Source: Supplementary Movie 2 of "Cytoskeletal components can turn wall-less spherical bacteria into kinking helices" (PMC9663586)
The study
Spiroplasma citri is a wall-less bacterium that is naturally helical and swims by sending kinks along its body. Its internal cytoskeleton contains five MreB proteins (actin-like) and a protein called fibril. The authors put S. citri cytoskeleton genes into Mycoplasma capricolum subsp. capricolum (Mcap), a related wall-less bacterium that is normally coccoid or pleomorphic, is non-motile and has none of these genes, and examine cell shape and movement.

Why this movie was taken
It shows live Mcap carrying all five mreB genes plus the fibril gene (Mcap mreB1-5-fib). Darkfield microscopy, no fluorescent marker: cells scatter light and look bright on black. Cells are free in SP4 liquid medium, in a layer about 15 µm thick, so Brownian motion and drift are expected. Three sequences follow one another, with black borders around the image. Videos were recorded at 10 to 30 frames per second; playback speed is not stated and no clock is visible in the frames checked. The stated scale bar is 5 µm.

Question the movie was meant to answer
What shapes do these cells have, and how, if at all, do their bodies move or change shape over time?

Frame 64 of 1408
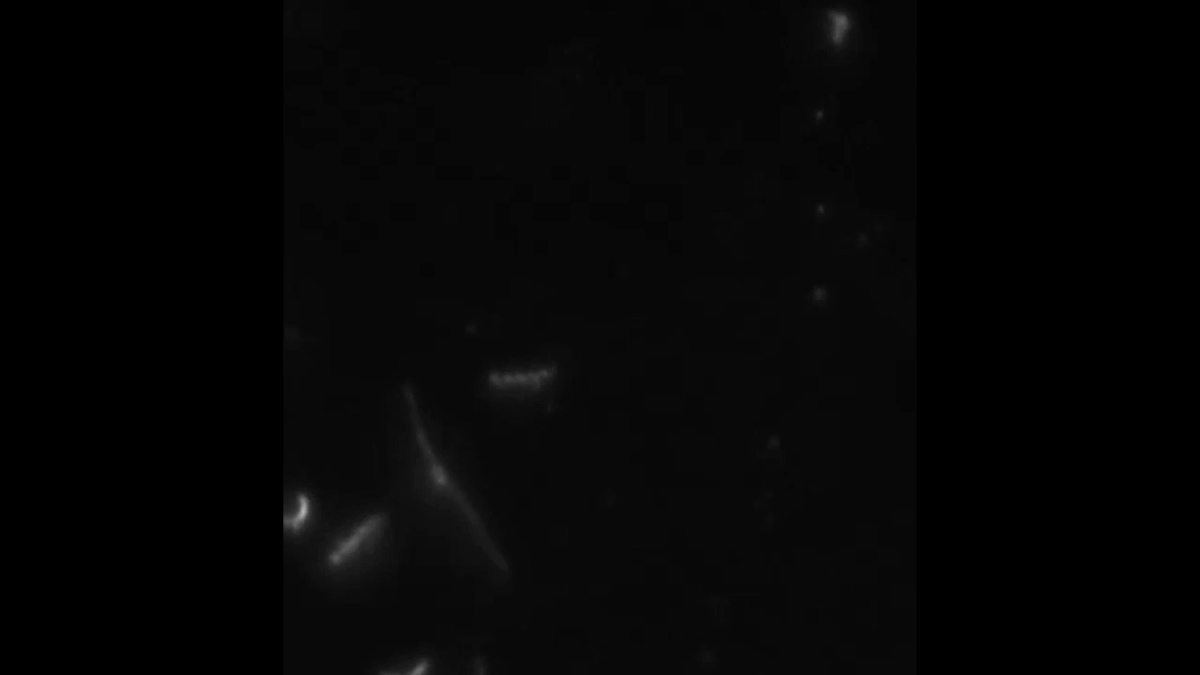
Mcap has no cell wall, so membrane tension and internal pressure tend to round it up, and it is normally coccoid or pleomorphic. These cells carry five *S. citri* MreBs, actin-like proteins that polymerise using nucleotide, plus fibril, which in *Spiroplasma* forms a ribbon along the inner side of the membrane. In *Spiroplasma*, this cytoskeleton is thought to hold the body in a helix and to drive swimming by switching the helix's handedness locally, which sends a kink along the cell. The experiment asks whether these parts alone can shape, and perhaps move, a cell that never had them.

In this frame several cells are elongated rather than round. One short, rod-like cell scatters light in a row of evenly spaced bright spots with a slight zigzag, as expected of a tightly coiled helix seen side-on; a chain of small cells is a less likely alternative. A neighbouring rod is straight and only faintly beaded, a cell at the edge of the field is curved, and a long thin filament has a bright swelling midway, possibly cell body or a fold. The faint dots could be small round cells or vesicles. The cytoskeleton therefore probably imposes shape, though unevenly between cells. One frame cannot show whether any cell bends or kinks actively, and Brownian jostling must be excluded.

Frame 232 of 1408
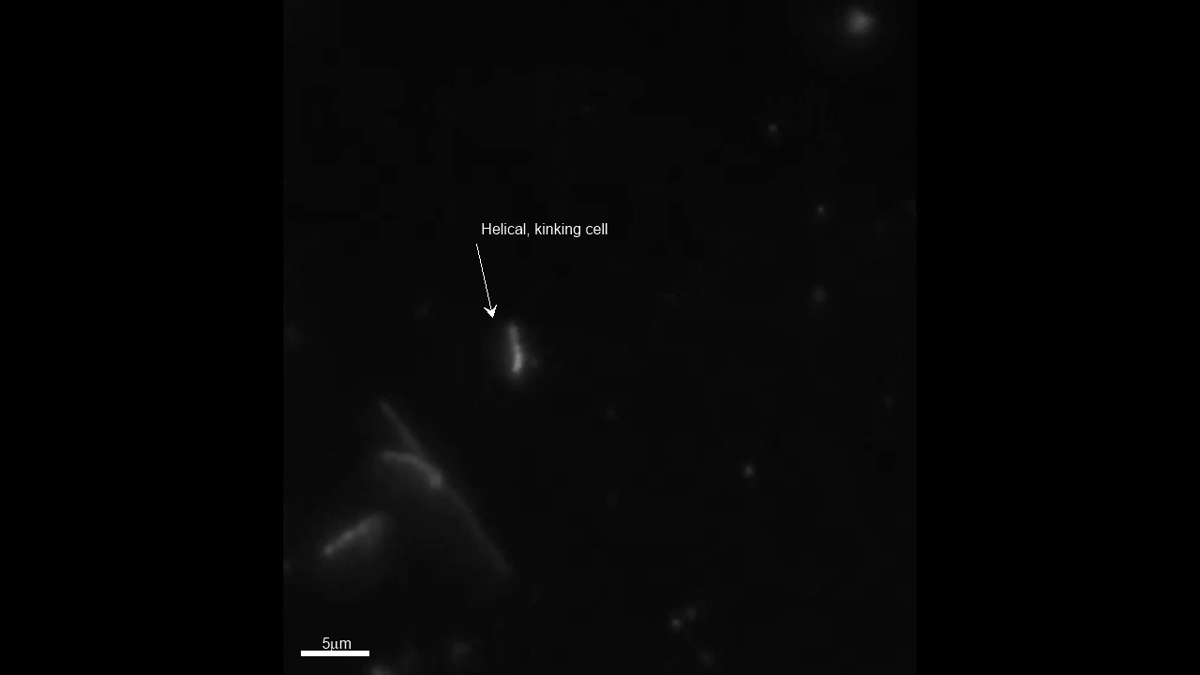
The arrowed cell passes a sharp kink along its helical body, much as a swimming *Spiroplasma* does. Its zigzag body, about 5 µm long, first stays nearly straight as it turns. It then thickens near one end, folds at mid-body to a near right angle with a straight arm of about 2.3 µm on each side, and carries a bright knot at the far end before straightening, now turned by roughly 45 degrees. A second bend starts from the same end and reaches the middle before the cell tilts and its shape is lost; it reopens as a shorter, gently bent rod. Smooth thermal flexing would not readily move a sharp corner along the body, and the neighbouring rod stays straight, although it may be stuck down. Local rearrangement of MreB and fibril is the likely cause, but no handedness switch is resolved. The cell ends only about 2 µm from its start, so the kinks produce no clear swimming.

The swelling on the long filament now looks like a junction: a third, curved arm swings in and out of view there, either a branch or an attached cell, perhaps moving passively.

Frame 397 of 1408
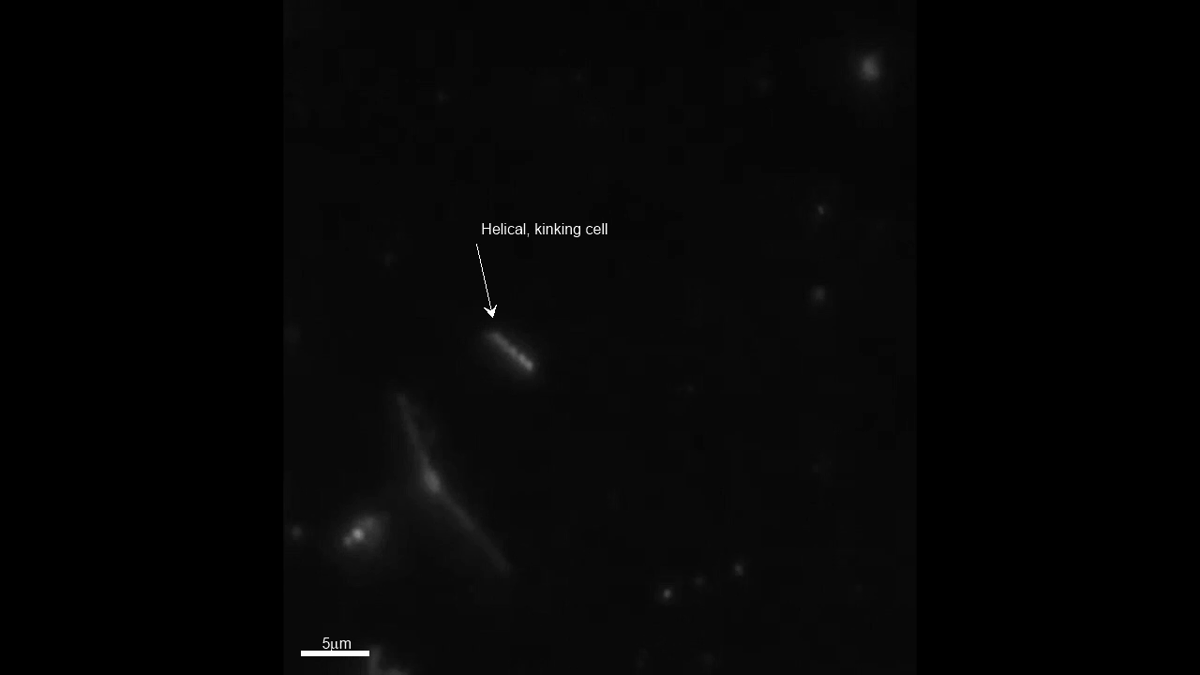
The arrowed cell sends another kink along its body and recovers, so its helix can be remodelled locally without being lost. It goes from a shallow curve to an almost straight row of regular bright spots about 5 µm long. One tip then hooks, a sharp corner appears about a third of the way along, moves just past the middle at roughly a right angle, and nears the other end before the arms line up again. The coils survive on both sides, as expected if MreB–fibril rearrangement passes along the scaffold, although a handedness switch is still not resolved. The cell then looks short and briefly folded, probably tilted, and reopens through a gentle curve into a straight, beaded rod. It turns widely but stays within about 2 µm, so there is no clear net swimming; in thin medium even *S. citri* moves mostly by Brownian motion (PMC6244147).

The neighbouring rod now turns, shows beads and looks shorter, probably by tilting, which corrects my suggestion that it was stuck down; it too may be helical. The filament's side arm shortens and disappears from view, and the filament bends at the junction. Tilt and passive flexing could explain both.

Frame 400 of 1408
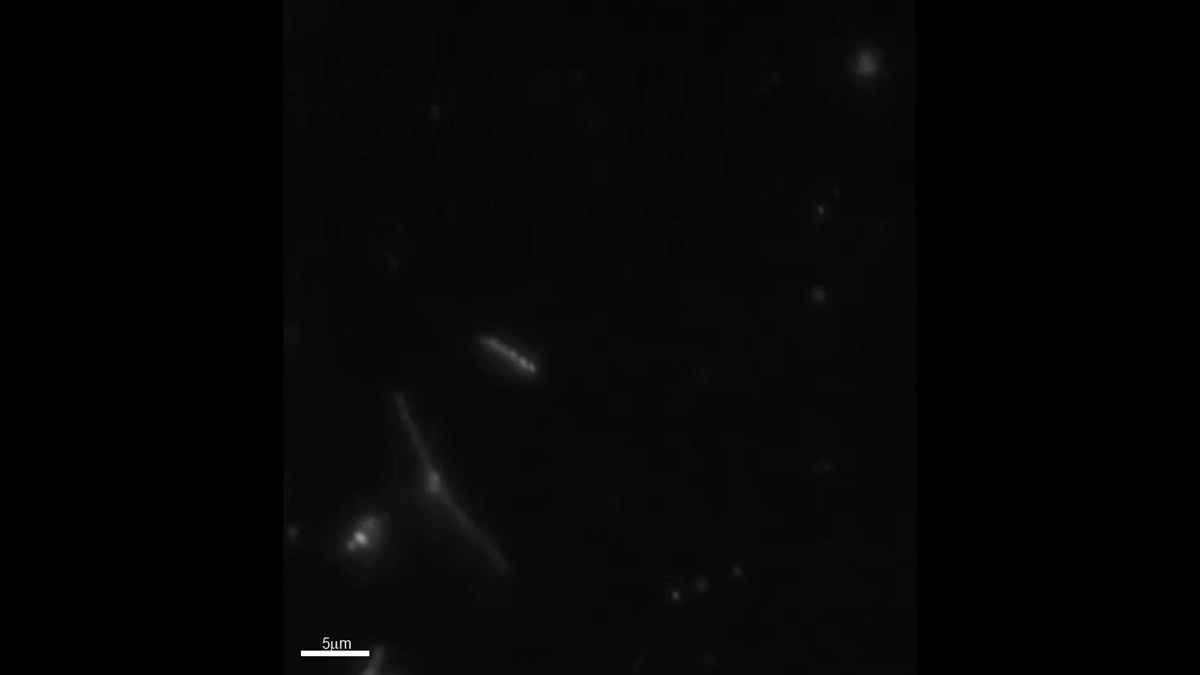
The helical cell keeps its shape across these three frames and neither folds nor kinks. It stays nearly straight, turns by roughly ten degrees about its middle and looks slightly longer, at a little under 5 µm. A small turn with some levelling into the focal plane would explain both changes, and Brownian rotation is enough to cause that. The bright spots are clearer toward one end than the other, probably because that half is better focused, although a less tightly coiled half cannot be excluded.

This quiet interval suggests that the sharp folds seen earlier are separate episodes rather than a constant wobble, with the MreB–fibril cytoskeleton probably holding the coil between them. It is too short to show how often they occur. The long filament stays bent at its bright junction, and the neighbouring cell remains short and beaded, so neither shows clear active bending here.

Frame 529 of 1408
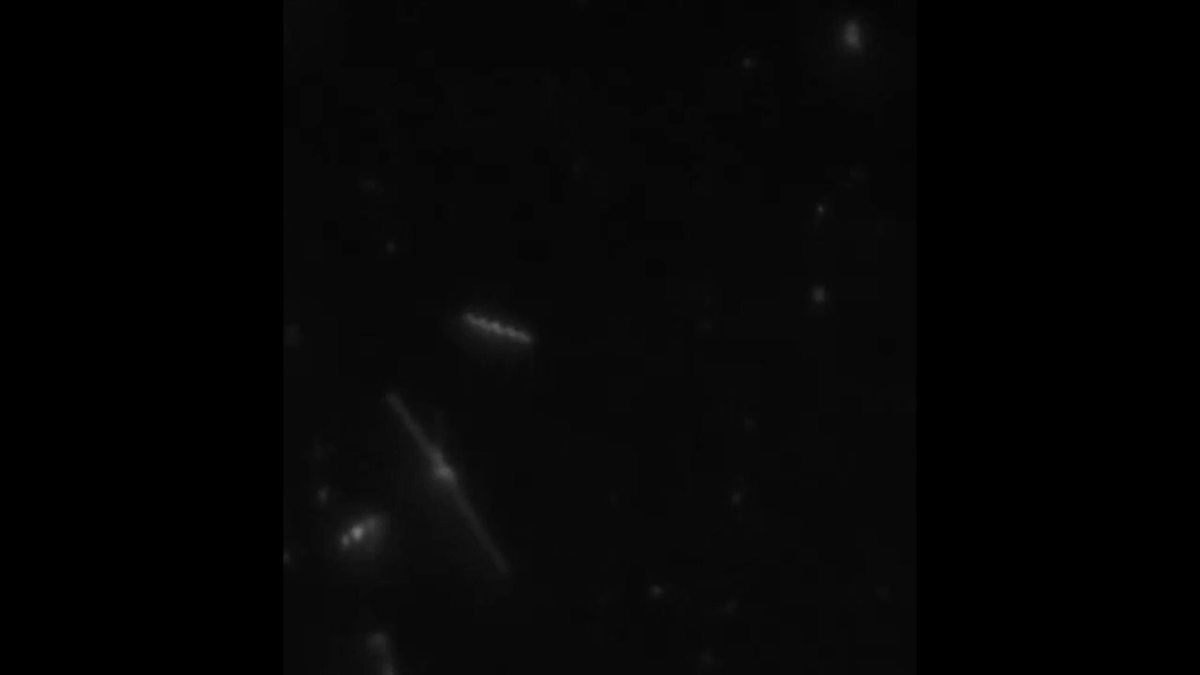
The helical cell passes two more kinks along its body and recovers its coil each time. In the first, one tip hooks and folds over, the corner reaches mid-body as a tight V with arms of roughly 2–3 µm, and a bright knot arrives at the other end as the rest straightens. In the second, the corner forms about a third of the way along, lies beyond the middle as a shallower bend, then hooks sharply about 1.6 µm from the far end before the cell straightens into a regular zigzag about 5 µm long. Both run from the same end to the other, so a fixed weak hinge does not fit; the MreB–fibril cytoskeleton probably rearranges progressively, and one end may be set up to start it. The cell straightens between the two, so they are separate kinks. A handedness switch is not resolved. The cell's centre shifts only about 2 µm, still within Brownian drift.

The filament's curved side arm reappears twice at the same junction, so it stays attached and its earlier disappearance was probably tilt out of focus. The filament ends straighter, which passive flexing could explain.

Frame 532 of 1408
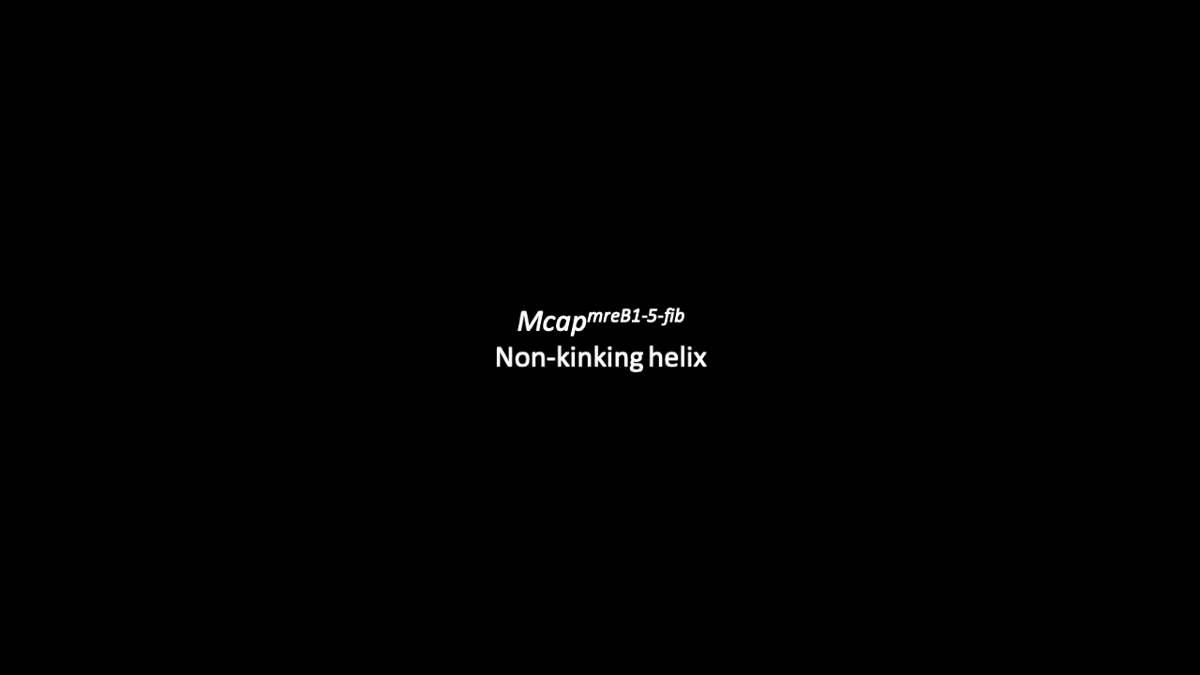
No cell behaviour can be read here: the first sequence has ended, with the helical cell last seen nearly straight and regularly coiled, and a title card announces a "non-kinking helix" of the same Mcap mreB1-5-fib strain. The label is the authors' classification, not something yet seen. It implies that the repeated sharp folds of the first cell were what they call kinking.

If the next cell does keep its coil without folding, then holding a helix and kinking are separable in cells carrying the same genes. The MreB–fibril cytoskeleton could then set the shape in both cells but rearrange in only some, perhaps because cells differ in protein amounts, filament assembly or energy state; this is a guess. Such a cell would also be a useful comparison for Brownian motion: if it turns and drifts but does not fold sharply, thermal bending becomes a weaker explanation for the earlier folds.

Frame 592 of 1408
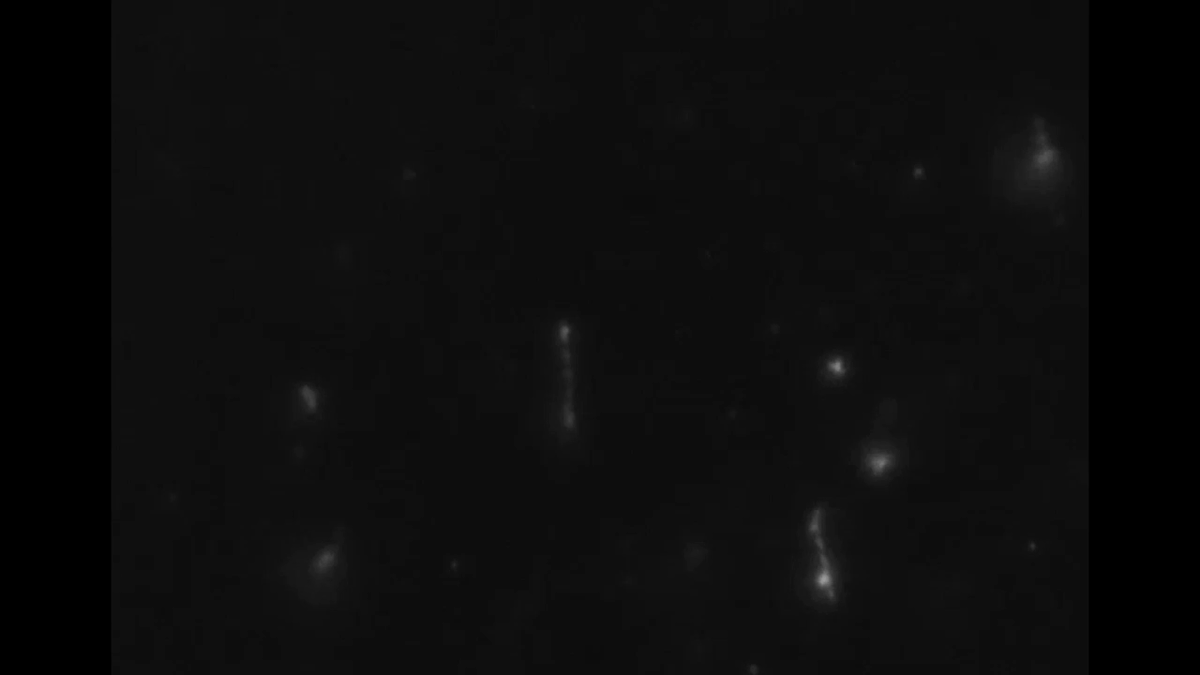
The same strain again gives a mixture of shapes in this new field, so carrying all five MreBs and fibril does not produce one uniform body form. One isolated cell is long and almost straight, with faint, uneven beading and brighter ends. It is probably the "non-kinking helix" of the title, although nothing marks it and its coils are less clear than the first cell's zigzag, perhaps because of weaker contrast or focus. A second elongated cell bends in a shallow wave and has a bright swelling near one end with a thin tip beyond it. The swelling could be membrane that the cytoskeleton constrains poorly, a local fold, or an attached round cell.

The compact bright bodies may be coccoid Mcap cells or rods seen nearly end-on; those with hazy tails are probably tilted. The straight cell shows no sharp fold, but this single view cannot show whether it ever kinks, so the comparison with Brownian motion is still to come.

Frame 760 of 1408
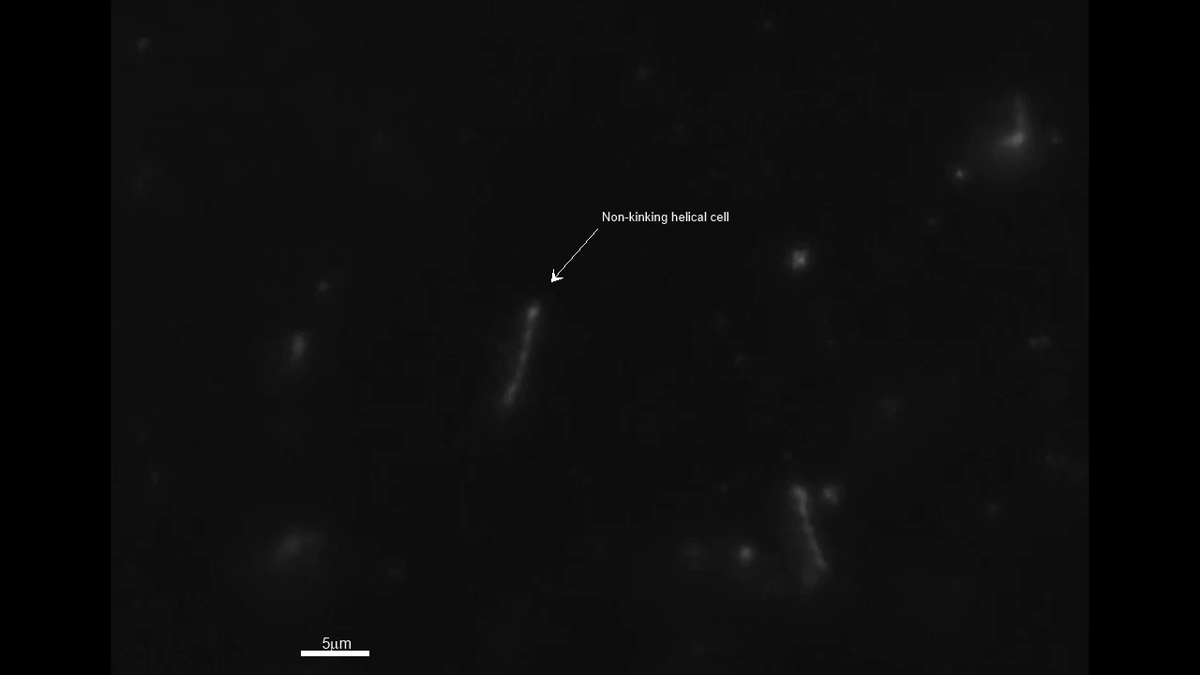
The arrowed cell keeps its helical body without folding, so holding a coil does not by itself make a cell kink. It stays 7–8 µm long and nearly straight, bowing smoothly at most, while it swings through roughly 45 degrees and ends about 20 degrees from where it began; a row of regular bright spots is clearest when it lies level in focus. It shifts 3–4 µm, but nearby small bodies move in a similar direction, some further, so drift and Brownian rotation suffice. The same jostling does not fold this longer cell, making thermal bending a weaker explanation for the first cell's sharp kinks, unless this cell is simply stiffer. Its MreB–fibril cytoskeleton is probably assembled but not rearranging; why is unknown.

The second elongated cell straightens apart from a slight bend near one end. Its "swelling" separates and drifts away, so it was a neighbouring small body, correcting my earlier note. A blurred cell at the field's edge repeatedly changes outline and ends L-shaped, through bending or tilt.

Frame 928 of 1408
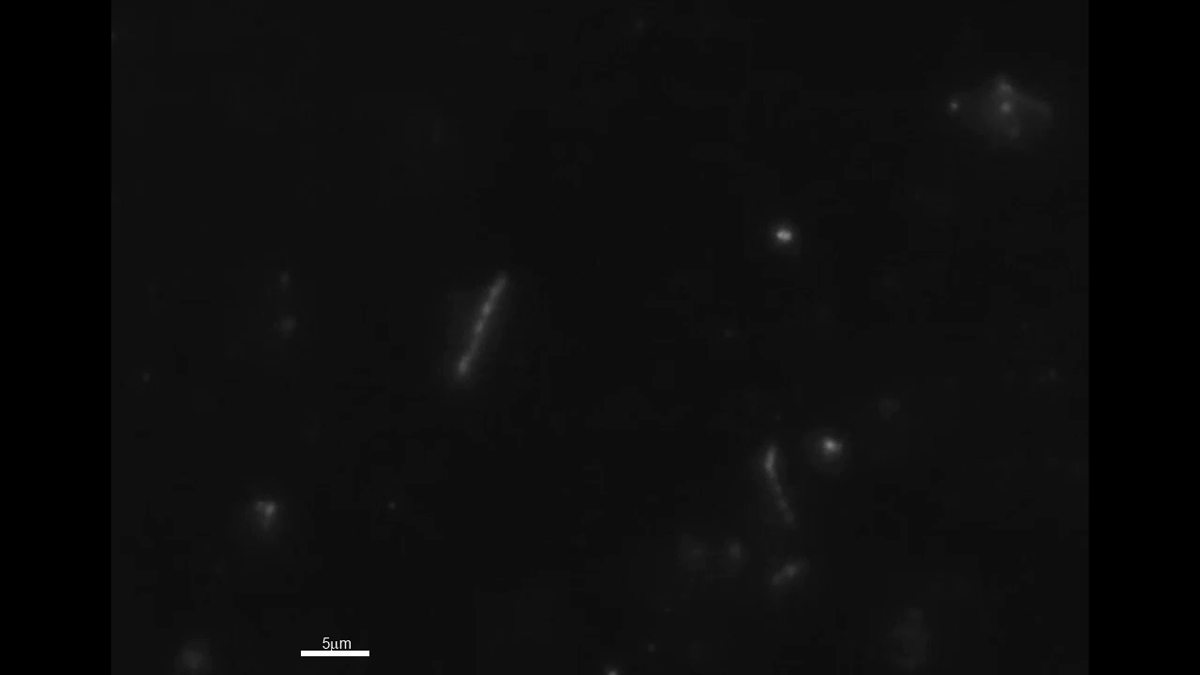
The arrowed cell keeps its helix through another long stretch of jostling without folding sharply, so its cytoskeleton holds a stable coil but shows no sign of the local rearrangement seen in the first cell. A row of about six regularly spaced bright spots, roughly 1.3 µm apart, becomes clear along its 7–8 µm body as it levels into focus, which strengthens the helical reading; the first cell's spots were closer, about 1 µm apart. It twice bows as a smooth arc, bent by perhaps 40 degrees between its ends, and springs straight again, and it swings about 15 degrees one way, then nearly 25 degrees back. Smooth, brief flexing like this is what thermal motion would give. Its shift of 3–4 µm is shared in size and roughly in direction by the second elongated cell, so drift, not swimming, probably carried both.

The second cell shortens with one bright end, probably by tilting, then lengthens and shows a moderate bend near that end. A bend was already there earlier, so this could be a lasting irregularity instead of a kink. The L-shaped cell at the edge becomes a hazy cluster, and tilt leaves its shape unreadable.

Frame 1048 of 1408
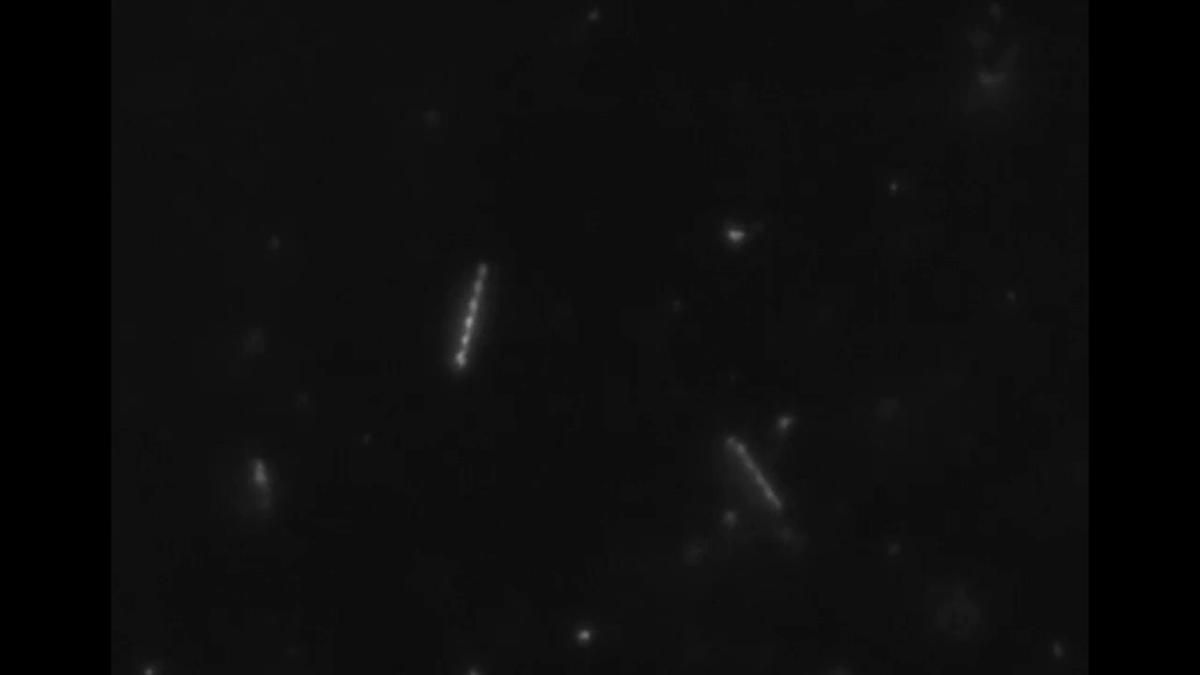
The arrowed cell goes on holding its helix without a visible fold, so its MreB–fibril cytoskeleton still behaves as a stable scaffold. Its coil becomes clearer as it levels into focus, with about six bright spots spaced roughly 1.3 µm apart along a body 7–8 µm long. It bows gently, straightens and swings about 15 degrees one way, then returns unevenly by about 25 degrees. Its centre moves only about 1 µm, so there is no sign of swimming. The second elongated cell makes a similar last turn in the same direction, which fits Brownian rotation or gentle flow.

The second cell loses its earlier bend and stays mostly straight, so that bend was not a rigid irregularity, as I suggested; a small hook returns at the same end, perhaps a flexible tip or a tilt effect. Faint beading suggests it may be helical too. The blurred cell at the edge goes from a bar to a V, either by bending or by tilt.

